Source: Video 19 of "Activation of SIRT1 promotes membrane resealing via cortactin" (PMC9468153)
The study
The authors injure the plasma membrane of cultured muscle cells, COS7 cells and isolated mouse muscle fibres with a laser, and test what the deacetylase SIRT1, its activator resveratrol and the actin-binding protein cortactin do in membrane resealing and in the actin cytoskeleton.

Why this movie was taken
It is the knockdown half of a pair; the other movie shows control siRNA. A C2C12 mouse myoblast treated with siRNA against cortactin (Cttn) expresses actin-GFP (green, reports actin). Single confocal view, 100x objective. A 1 µm x 1 µm area at the cell edge is hit with a 405 nm laser, 15 pulses over about 20 s; per the methods, images are taken every 5 s before injury, during or just after it, and for up to 4 min afterwards. No clock or scale bar is visible in the two frames checked, and the exact frame of injury is not stated. The white square is not explained; it probably marks the region around the injury site.

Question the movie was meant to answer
How does actin-GFP at and near the injured cell edge behave over time when cortactin is reduced?

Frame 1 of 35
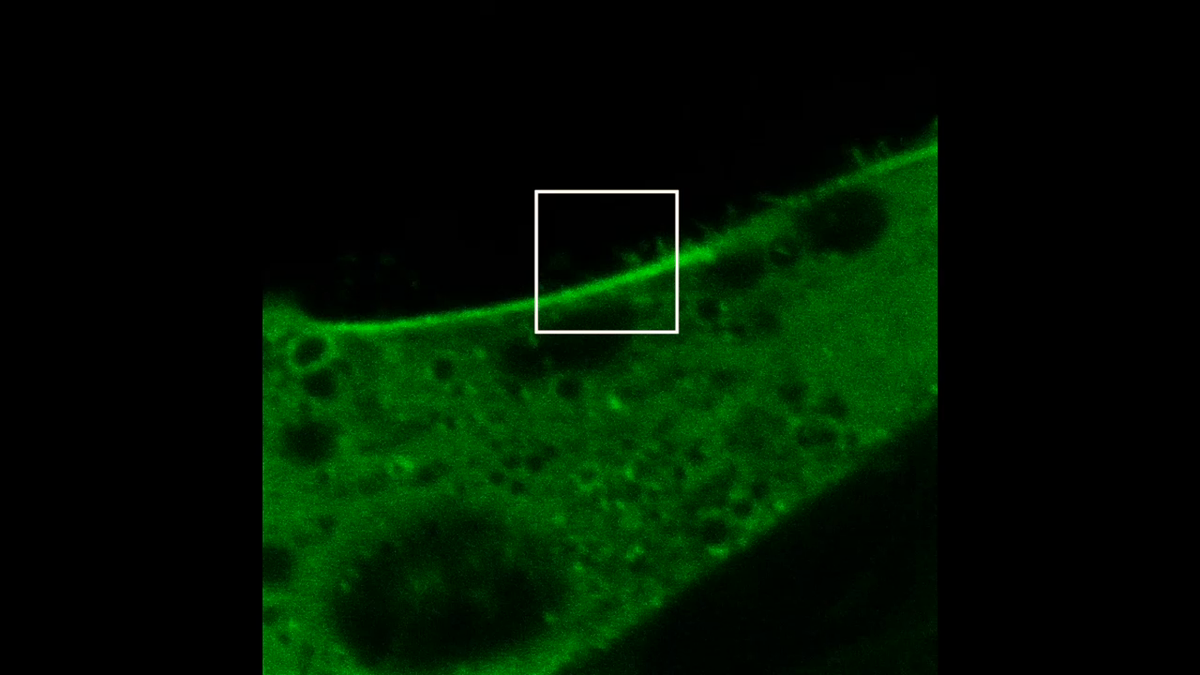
This myoblast appears to be still uninjured: its actin cortex runs unbroken through the boxed stretch of membrane where the laser will probably strike. Actin-GFP reports both monomers and filaments. The diffuse cytoplasmic signal is probably largely unpolymerised or finely meshed actin, a reserve for new filaments, while the intense line under the upper membrane is a dense filament bundle. That edge curves smoothly inward, as expected of a contractile cable under tension, and short filopodia-like spikes project from it. The opposite edge has no comparable cable. Deeper in, actin forms puncta and rings around some vesicles, while other vesicles or vacuoles and the nucleus largely exclude it.

In other cells, a membrane tear lets calcium in; cortical actin is locally dismantled, which can lower tension and let vesicles reach the membrane, and then actin reassembles around the wound as the membrane reseals. Cortactin binds filaments and the Arp2/3 complex and stabilises branched networks, so its loss could weaken that rebuilding. The frame cannot show how far cortactin was depleted, but this cell still maintains a strong resting cortex. The test is therefore whether it can mobilise actin to the wound, with this intact edge as its baseline.

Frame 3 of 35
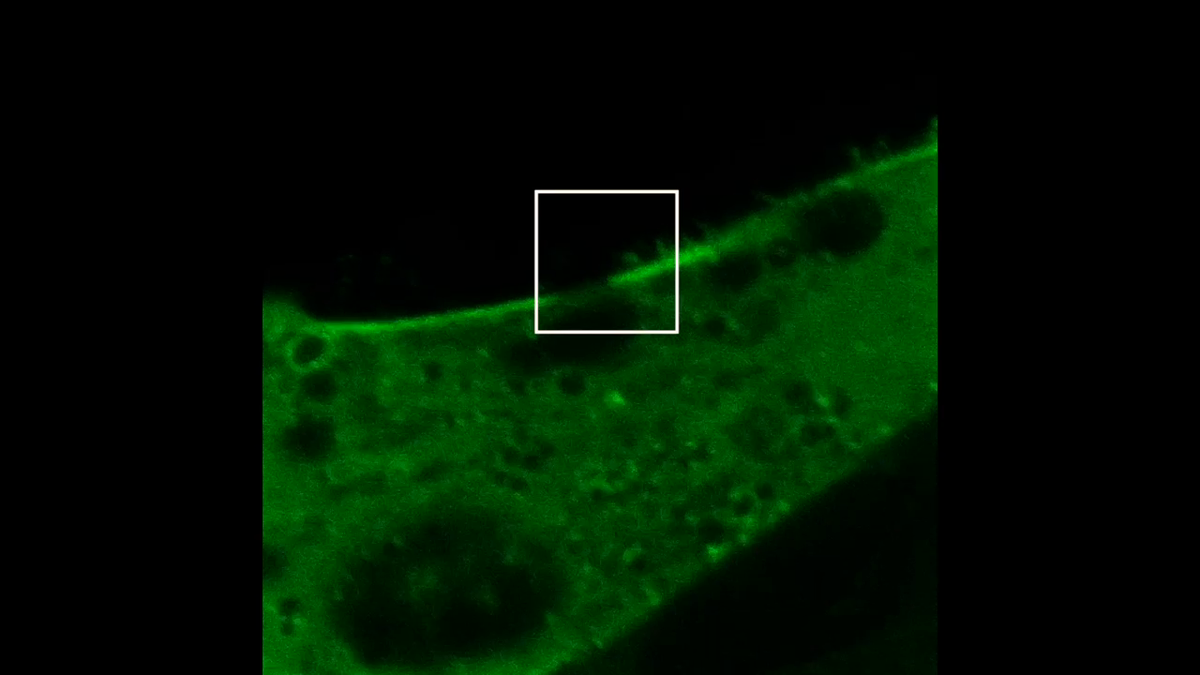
The laser has now hit this myoblast. The actin cable, still continuous one frame earlier, has a sharp gap inside the box, so the first exposure to the pulses falls between frames 2 and 3. The abrupt loss probably combines filament destruction with bleaching of actin-GFP by the 405 nm light, and this marker alone cannot separate them or prove that the membrane is open. If it is open, calcium entering there could add to the loss by activating severing proteins and proteases, as in other wounded cells.

The cut ends have not visibly sprung apart: the neighbouring spikes hold their places and the edge keeps its curve. Either the flanking cortex is well anchored to membrane and substrate, or part of the gap is bleached but intact filament, so my earlier inference of a tense cable is less secure.

No actin has gathered at the wound yet. The actin-poor compartment just beneath it was there before injury, so it is not a wound response.

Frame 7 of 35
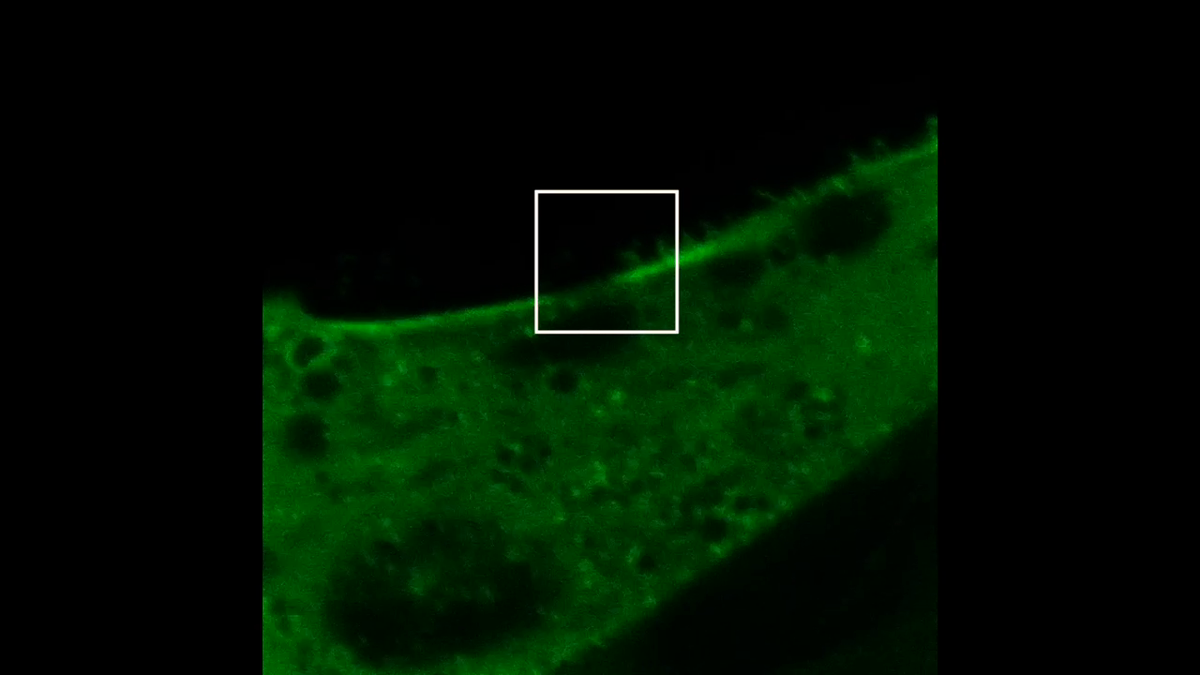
The wounded cortex stays open in actin terms: over roughly 20 s at the stated imaging rate, this myoblast neither rebuilds the cable across the gap nor gathers a broad actin patch or ring around it. Faint actin-GFP marks the edge between the two stumps, and by the end of the interval one weak speck has begun to stand out just inside that edge, beside the spike-free stump, so a little actin may already be collecting there. The pulse train itself lasts about 20 s, so the laser may still have been removing or bleaching actin for much of this interval, and the absence of recovery cannot yet be blamed on low cortactin.

The stump on the spike-bearing side dims, and the front of its dense actin slips back by roughly an eighth of the gap width. This could reflect filament loss spreading slightly from the wound, further bleaching or a small focus shift. It does not look like elastic recoil, because the spikes beside the wound keep their places while changing shape modestly, so the neighbouring cortex remains anchored. Actin puncta and vesicles deeper in the cell shift or come in and out of focus, but show no directed movement toward the injury.

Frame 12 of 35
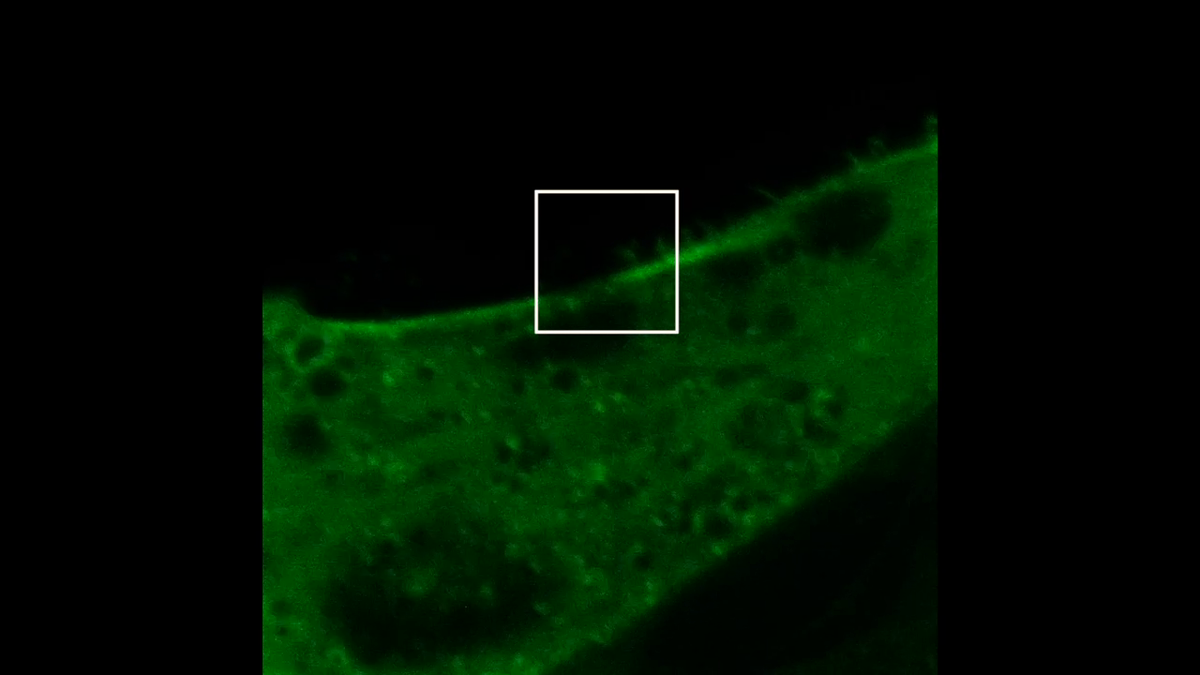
The myoblast still does not rebuild its cable, and by now the explanation has narrowed. About 45 s have passed since the gap appeared, at the stated rate, so the 20 s pulse train should be over and continuing laser damage no longer easily accounts for the gap. Unbleached actin-GFP monomers should diffuse in from the cytoplasm within seconds, so the limiting step is probably assembling or retaining filaments at the wound. That would fit reduced cortactin, but a bleached, slowly exchanging bundle could look the same, and this cell alone cannot show what cortactin would have changed.

The speck just inside the edge beside the spike-free stump has brightened against a dimming cell, so some actin does collect there. It could be a small new assembly or vesicle-associated actin, but it does not broaden into a patch or ring. The spike-bearing stump dims further while its front stays almost where it was; because the cable also fades away from the wound, bleaching during imaging or a focus change probably contributes.

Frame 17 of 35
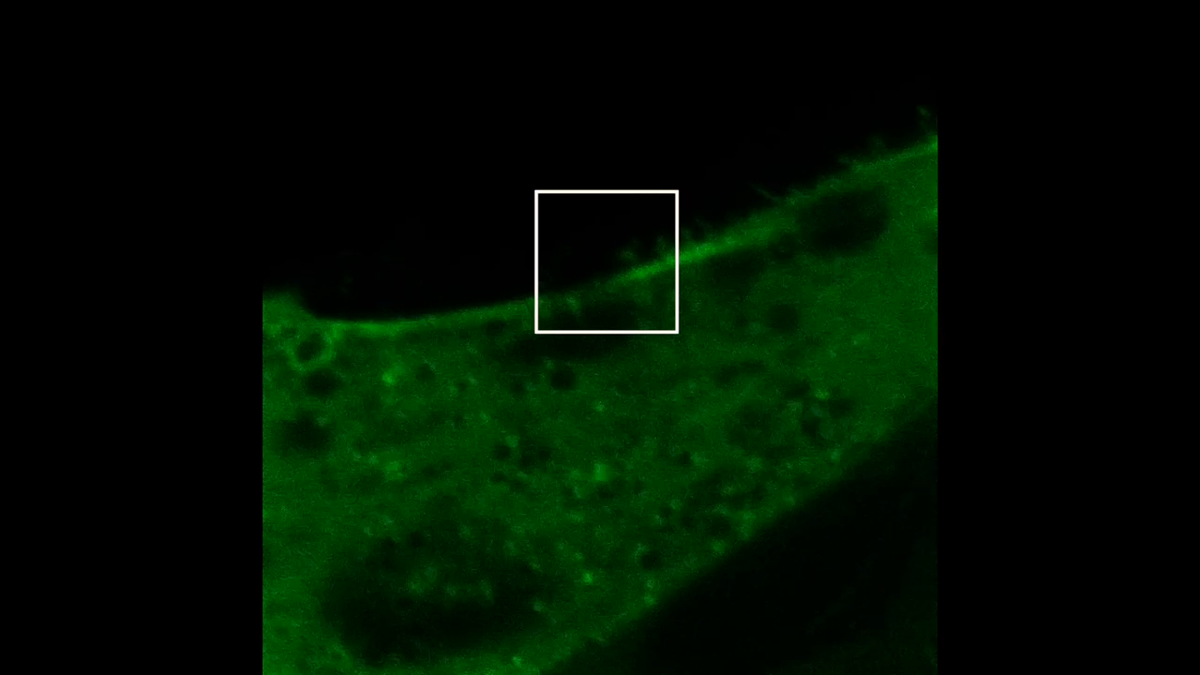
The myoblast still leaves its cortical gap unfilled about 70 s after the gap appeared, at the stated rate. Only a thin, faint actin-GFP margin joins the stumps, and neither stump extends toward the other. The speck beside the spike-free stump persists as a short streak pointing into the cytoplasm, but it does not brighten or spread along the edge. If it is new filament, assembly can start here but does not build into a patch, which would fit poor branch stabilisation with little cortactin; it could equally be vesicle-associated actin.

Actin elsewhere is not frozen: deep in the cell, the curved actin patch around a vesicle cluster shrinks to a small spot while the vesicles rearrange, probably through local filament turnover or a focus shift. None of this actin visibly moves to the wound. The cable loses about a tenth of its signal on both sides of the wound while the cytoplasm hardly changes. Uniform bleaching of one freely mixing pool would not do that. A stable bundle that bleaches and exchanges slowly, slow filament loss or a focus shift all would. The unchanged edge and spikes suggest the damage stays local, but actin-GFP cannot show whether the membrane has resealed.

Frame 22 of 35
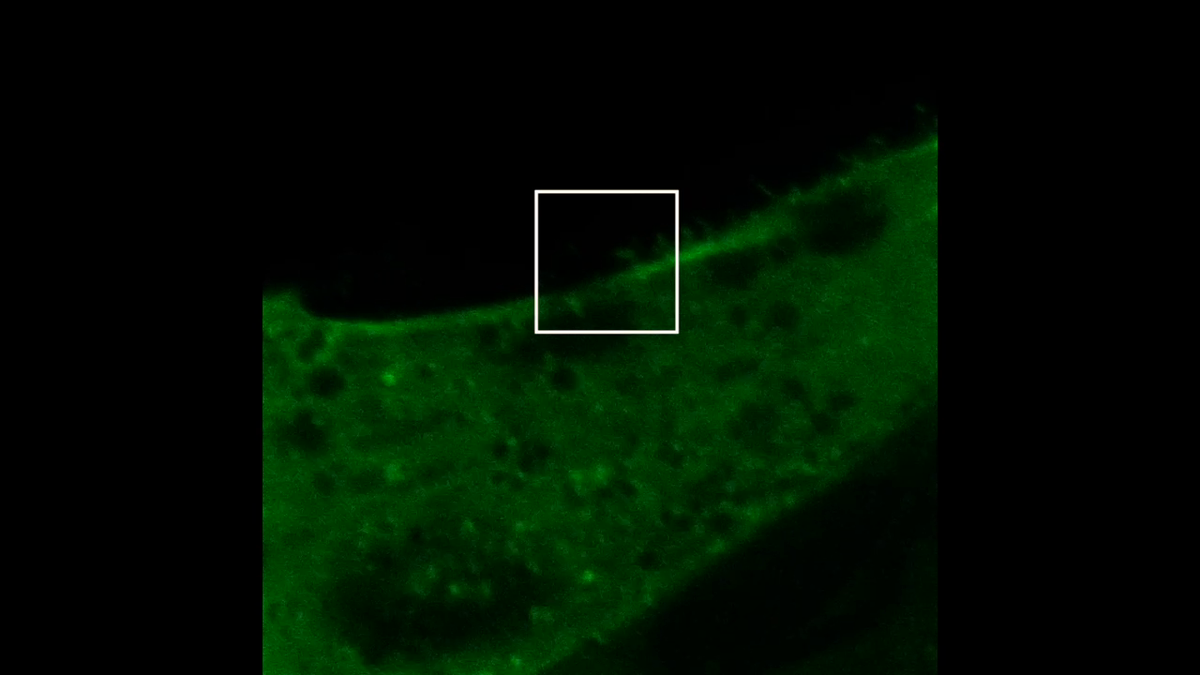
The myoblast still does not restore its wounded cortex: about 95 s after the gap appeared, at the stated rate, only the faint actin-GFP margin joins the stumps. The speck beneath it stays compact without recruiting more actin, so it looks less like the start of a repair patch and more like a stable vesicle-associated or small filament structure. A second small punctum flashes up for one frame ahead of the spike-bearing stump and is gone in the next.

The gap in the dense cable widens: the front of the spike-bearing stump fades back by roughly another eighth of the original gap. The neighbouring spikes keep their bases while bending and changing length, so the dense actin is probably eroding or losing label in place rather than being pulled back, and membrane protrusions beside the wound remain dynamic.

Actin deeper in the cell also keeps remodelling. The ring around the large vesicle near the far, spike-free end of the edge loosens and deforms with its vesicle, and some puncta fade. Just under the cable beside the spike-free stump, a vesicle becomes more prominent, with actin strands around it, partly perhaps through focus, but none of this actin visibly reaches the gap. Actin dynamics are therefore not globally arrested; the missing response is local, which fits a failure to build or retain branched actin there with little cortactin, though this cell alone cannot prove it.

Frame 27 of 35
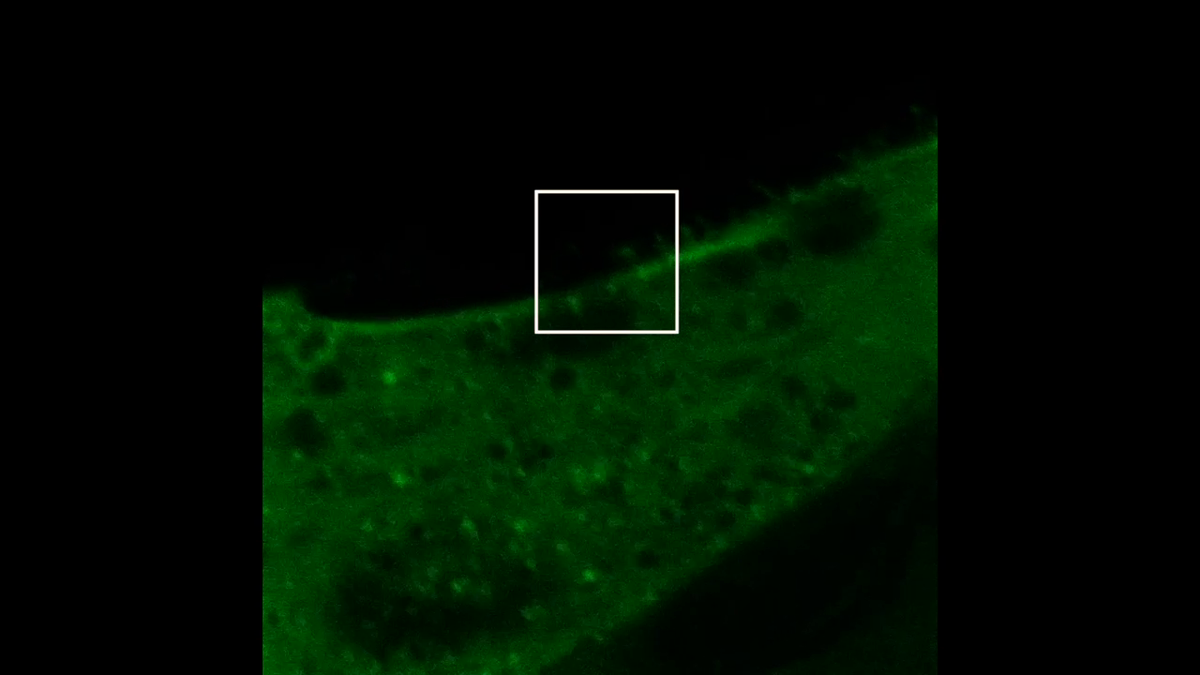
The myoblast now puts a little actin back at the wound, but only as isolated spots. About 120 s after the gap appeared, at the stated rate, a small actin-GFP punctum sits at the margin just ahead of the spike-bearing stump, where one flashed briefly in the previous interval. This time it appears early to midway through the interval and persists, while the older speck near the other stump stays about as compact as before. The thinned tip of the spike-bearing stump also looks beaded. These spots do not fuse, spread along the edge or restore the cable. They are probably poorly expanding filament assemblies, as expected if branches form but are weakly stabilised with little cortactin. Vesicle-associated actin, or a remnant of the old bundle left as the stump fades, remains possible.

Deeper in the cell, a diffuse actin patch condenses into a sharper spot, and puncta become more numerous over the nucleus as its dark outline shrinks. That combination suggests the focal plane is shifting toward the nuclear surface, so the deep changes are only partly remodelling. None of this actin visibly moves to the wound, and the stump fronts and spikes hold their places.

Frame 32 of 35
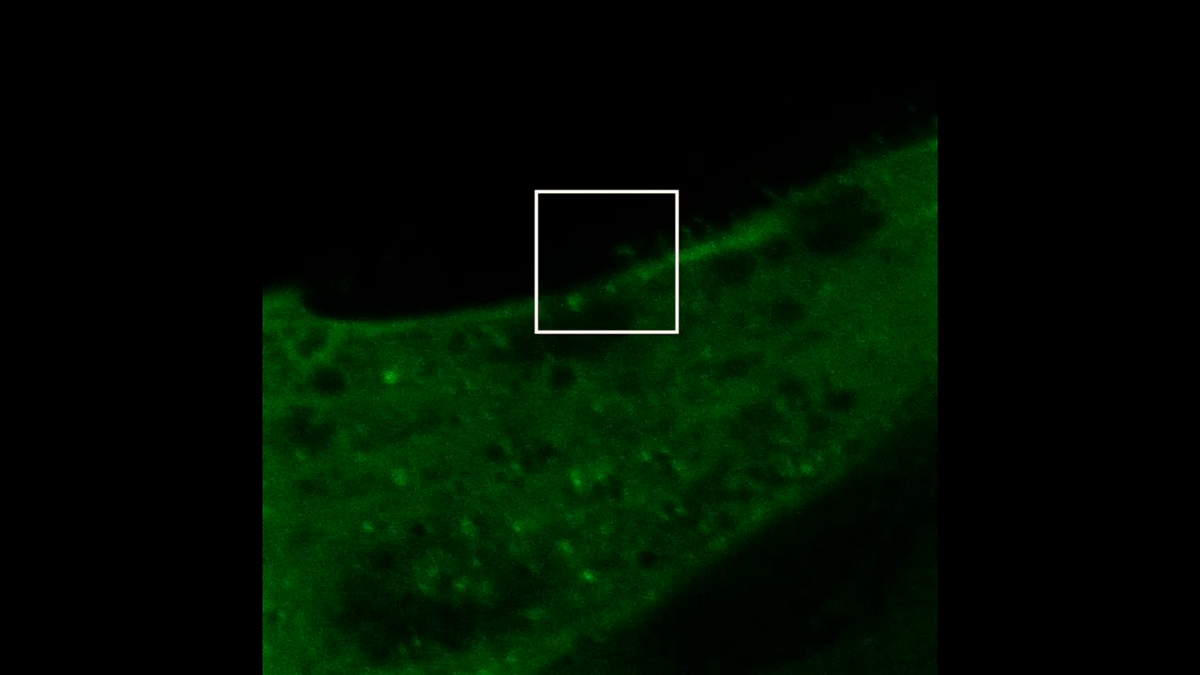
The myoblast still leaves its cortex unrepaired about 145 s after the gap appeared, at the stated rate. The speck beside the spike-free stump has gathered into a rounder, more compact spot and brightens by roughly a sixth even as the cell around it dims, so actin is still being added or concentrated there. The punctum ahead of the other stump persists without growing. Neither spreads along the edge. That fits actin held on a vesicle or in a small filament cluster better than a growing branched network. With little cortactin, new branches may fail to propagate, but that remains inference from one cell.

The cable on both sides of the wound dims about as much as the cytoplasm over this interval, without shortening or recoiling appreciably, which favours bleaching or focus drift over active disassembly now. Far from the wound, the actin ring around the vesicle loosens into a V-shaped band, and actin streaks are conspicuous among the vesicles just under the cable beside the spike-free stump. Deep puncta change modestly. Actin there still remodels, but none visibly travels into the gap.

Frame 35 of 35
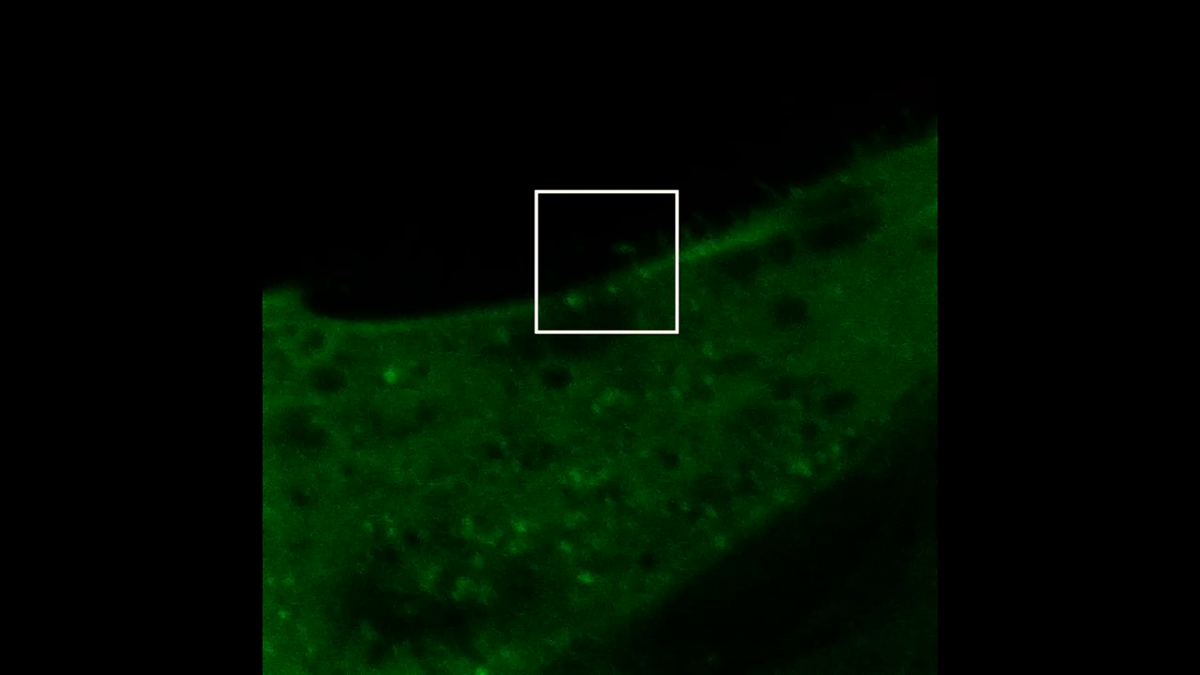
The myoblast ends the movie without rebuilding its wounded cortex: about 160 s after the gap appeared, at the stated rate, the stumps are still joined only by a faint actin-GFP margin dotted with the same few compact spots. These spots neither grow nor merge, so actin can be held at the wound but does not build into a broad patch or cable. The dense-cable gap is now about one and a half times as wide as when it opened, because both stumps, mainly the spike-bearing one, have faded back from it. Reduced cortactin could explain this by leaving new Arp2/3 branches poorly stabilised, but one cell cannot establish that, and later recovery cannot be excluded: in laser-wounded HeLa cells, wound F-actin exceeds its starting level only after about 6 min [PMC6636100].

The cable drops abruptly by roughly a tenth within one frame here while the cytoplasm barely changes, and the nucleus's dark outline shrinks again, so a focus shift probably accounts for part of this late loss. It also clouds the deeper changes: one punctum fades away, others over the nucleus regroup around vesicles, and the vesicle inside the far V-shaped band looks smaller. The poor actin response therefore looks local rather than a general arrest of actin. The edge holds its shape with its spikes in place, so the damage stays contained, though actin-GFP cannot report whether the membrane resealed.

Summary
Cortical actin filaments support the plasma membrane. In other cells, wounding admits calcium, cortical actin is cleared locally, and actin reassembles to help repair the membrane [PMC8509258]; cortactin stabilises Arp2/3 branches [PMC11102864]. This cortactin-siRNA myoblast starts with a continuous actin cable along its edge (frame 1). Between frames 2 and 3 the laser opens a gap, through filament loss, bleaching or both. Times below assume 5 s per frame after the gap appears.

By about 20 s (frame 7) a faint actin-GFP margin joins the stumps and one speck begins to stand out beneath it; by 45 s (frame 12) the speck is clear, and it brightens again around 145 s (frame 32). A second punctum flashes once at about 85 s (frame 20) and is established by about 120 s (frame 27). By about 160 s (frame 35) the wound holds a few compact spots, but no broad patch, ring or restored cable. The dense-cable gap is about one and a half times its initial width, because both stumps, mainly the spike-bearing one, fade back. Actin around deeper vesicles keeps changing, while the cable dims more than the cytoplasm, as it also does in the control.

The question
With cortactin targeted, actin-GFP is lost abruptly at the injured edge and returns only as small isolated spots near the stumps for about 160 s. Frames 2 to 3 show the loss, frames 7 and 17 the weak recovery, and frames 27 and 35 the spots and wider gap. The companion movie in the same format, Supplementary Video 18, is apparently the control. Its cell also shows a gap from frame 3 and does not rebuild its cable either, so an unrestored cable is not by itself a sign of low cortactin. What differs is that the control gathers a single patch near the middle of its gap, detectable within about 10 s and more than doubled in signal by about 85 s, and its gap edges stay put. The movie answers the descriptive question clearly for this cell. It answers only partly whether reduced cortactin is the cause: this is one cell of each kind, the wounds look different, knockdown is not shown, and bleaching overlaps filament loss. Later recovery cannot be excluded; in HeLa cells, wound F-actin exceeds baseline only after about 6 min [PMC6636100]. Membrane resealing is not reported.

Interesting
First, the cable does not spring apart, yet its dense-actin gap widens slowly from frame 3 to 35 while the neighbouring spikes stay in place; the control gap does not widen. Filaments may be eroding from the cut end when cortactin is low, or the focal plane may be shifting. I am confident of the widening and of the lack of large recoil, but unsure of the cause. Low-power bleaching without ablation, with z-stacks and phalloidin staining after injury, would help.

Second, compact actin spots persist at the wound without spreading (frames 27 and 35), although the first gains signal. They could be stalled branched assemblies, actin-coated vesicles or remnants of the fading stump. I am confident they persist, but unsure of their identity. Co-imaging Arp2/3 and membrane or lysosome markers, with Arp2/3 inhibition and cortactin rescue, could separate these.

Third, actin puncta over and around the nucleus look more prominent late (frames 27 and 35) than at the start. The nucleus's dark outline shrinks by more than half over the same period, so a drift of focus toward the nuclear surface is the likelier cause. Injury-triggered actin assembly on internal membranes, perhaps through calcium, remains possible; my confidence in it is low. Z-stacks of uninjured and injured cells, with and without external calcium, would test it.

